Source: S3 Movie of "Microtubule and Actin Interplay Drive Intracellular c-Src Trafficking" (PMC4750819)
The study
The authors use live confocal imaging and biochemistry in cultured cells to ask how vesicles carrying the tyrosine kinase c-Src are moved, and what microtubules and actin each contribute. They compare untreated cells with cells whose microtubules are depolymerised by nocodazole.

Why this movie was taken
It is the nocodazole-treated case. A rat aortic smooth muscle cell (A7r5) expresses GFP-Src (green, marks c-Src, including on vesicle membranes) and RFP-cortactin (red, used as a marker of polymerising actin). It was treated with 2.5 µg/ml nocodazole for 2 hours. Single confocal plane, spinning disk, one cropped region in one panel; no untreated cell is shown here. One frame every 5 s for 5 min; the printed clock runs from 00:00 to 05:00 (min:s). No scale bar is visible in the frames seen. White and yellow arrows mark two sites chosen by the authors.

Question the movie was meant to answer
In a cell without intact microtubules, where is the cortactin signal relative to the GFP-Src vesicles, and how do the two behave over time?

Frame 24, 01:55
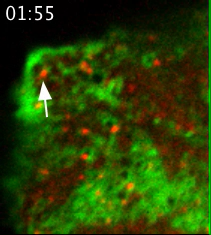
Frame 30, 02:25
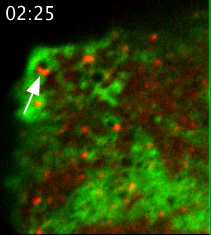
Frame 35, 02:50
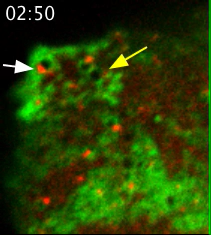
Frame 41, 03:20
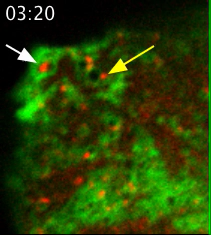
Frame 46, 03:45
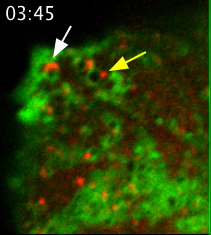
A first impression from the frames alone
Neighbouring cortactin patches circulate in the same rotational sense, starting at about the same time. Seen: on both the white-arrow and middle vesicles the net progression after about 01:40 is clockwise as viewed, at a similar pace, each taking very roughly 2.5-3 min per turn. Before this both show opposite or back-and-forth shifts. The yellow-arrow patch makes only a small shift of the same sense between 04:00 and 04:45. Inference: vesicles rolling against each other like gears would turn oppositely, so a shared sense would point to common cytoplasmic or cortical flow, a chiral bias in actin, or chance. With two vesicles, agreement by chance is one in two, so this is only a lead.

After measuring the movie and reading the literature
Two vesicles' actin patches both circle clockwise
In one cell without microtubules, actin-marker patches travelled clockwise around 2 of 6 measured vesicles while the other four showed no common direction, so the agreement is most likely chance between two separately turning vesicles.

First, what is missing or went against the claim. A shared rotational sense needs many vesicles and cells; here there is one cell, no other opened movie has cortactin, and image orientation is unknown. Of six vesicles I could score, 2 rotate in a sustained way, both clockwise; the other four give -3, -94 (with a gap), +66 and +52 degrees. There is no common sense.

What is seen is nonetheless striking. When microtubules are gone, Src vesicles carry a bright cortactin patch on one side. From about 01:40 to the end the white-arrow vesicle's patch turns 295 degrees clockwise and the middle vesicle's 475 degrees. Twelve tracker settings, including green-only, change these by at most about 12 degrees. On the white vesicle a continuous red crescent slides from bottom, along the left, to top. On the middle one the first half-turn is less clean, with pieces fading on one side and brightening on the next.

'Same pace' and 'same start' hold only loosely: about 4.1 and 2.5 minutes per turn, both stop-and-go, with the middle vesicle reaching a half-turn 70 seconds earlier and no significant correlation of angular speed. The yellow vesicle's small late clockwise nudge is no larger than an earlier one the other way. Drift is at most 1.4 pixels, and the middle vesicle's near neighbour does not rotate, which argues against common flow.

The likely reading is two separate vesicles on curling paths, each with a short trailing comet, agreeing by chance. Headings turn with patches, and motion has a component away from the patch in about nine frames in ten, but statistical support is weak (joint p 0.03 for two vesicles, 0.05 with yellow). The patch does not lead the motion: it aligns best, 0.80 and 0.87, with the heading 20-25 seconds earlier. So it trails, and I cannot say that it steers. For the middle vesicle, a vesicle passively held opposite a revolving patch remains possible. Cause is untested.

Beads driven by actin are already described as turning because the tail re-orients along their surface (PMC3486854). The source paper reports rear patches and randomised motion; its four main figures show no patch rotation. What is left is modest: a cortactin patch making most of a circuit or more, on 2 of 6 Src vesicles in one cell.

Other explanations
1) Chiral bias in vesicle actin, about 7%. For: both large rotations are clockwise; v85_155 leans so. Against: yellow -3, two others +66 and +52 deg; 2 of 6 rotate; mirror orientation unknown.

2) Shared cytoplasmic or cortical flow, or cell-edge movement, about 6%. For: both lie near one corner and the white vesicle hugs the edge. Against: low drift, and the yellow vesicle next to the middle one does not rotate; different onsets. Edge confinement could still bend the white path.

3) Gear-like contact, about 1%. White and middle lumens are about 25-45 px apart; yellow does not counter-rotate.

4) Focus or identity artefact, about 6%, mainly the middle vesicle: split patches in frames 24-27 and 48-54. Against: the white crescent slides continuously south-west-north in frames 29-46; all tracker settings agree on patch angle.

On mechanism: an actin assembly wave revolving around the vesicle and displacing it passively, versus a trailing comet on a curling path. The pixels do not decide between these for the middle vesicle; for white the wide arc favours the comet.

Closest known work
PMC3486854 (opened), nearest for the mechanism: actin-propelled beads whose paths curve mainly because the tail re-orients along the bead surface, through chance filament imbalance, with a predicted Gaussian curvature distribution; its introduction cites helical motion explained by a persistent torque. Same: a tail creeping round a round load goes with a turning path. Differs: beads, not endosomes; no full circuit of a patch in what I read. Left as new: a cortactin patch making most of a circuit (white) or more (middle) of a Src vesicle, on 2 of 6 vesicles.

PMC4750819 (source, opened): same movie; rear cortactin and randomised motion; no rotation.

PMC2921345 (passages): motile vesicles with comets behind them; no circling passage returned.

PMC11076292 (passages): nocodazole lets interphase mitochondria be driven by actin comets; no patch circuit in passages read. Its references name Mitsushima 2010, revolving actin clusters in mitosis (not opened).

PMC3236215 (passage): microtubule perturbation and Listeria comets; no rotation.

PMC5483015 (searched inside): endosome-specific actin; only reference-list hits.

PMC12387757 (abstract opening only): clockwise nuclear rotation in epithelial cells; different scale.

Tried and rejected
Stage drift and repeated frames: rejected. Red-bleed or tracker bias as the source of patch rotation (12 settings): rejected for patch angle, not excluded for the middle vesicle's sideways motion. Synchrony: not significant. Common sense across six vesicles: not found. My own first idea that the patch steers the vesicle: came out against, since patch orientation lags motion by 20-25 s. RhoB spot beside a large Src vesicle in S4 as a proxy: stays on the right, no circuit. Literature on a patch circling an endosome or phagosome: no direct match in titles and abstracts. Cannot be run here: sense in other cells, in untreated cortactin cells, and camera orientation.

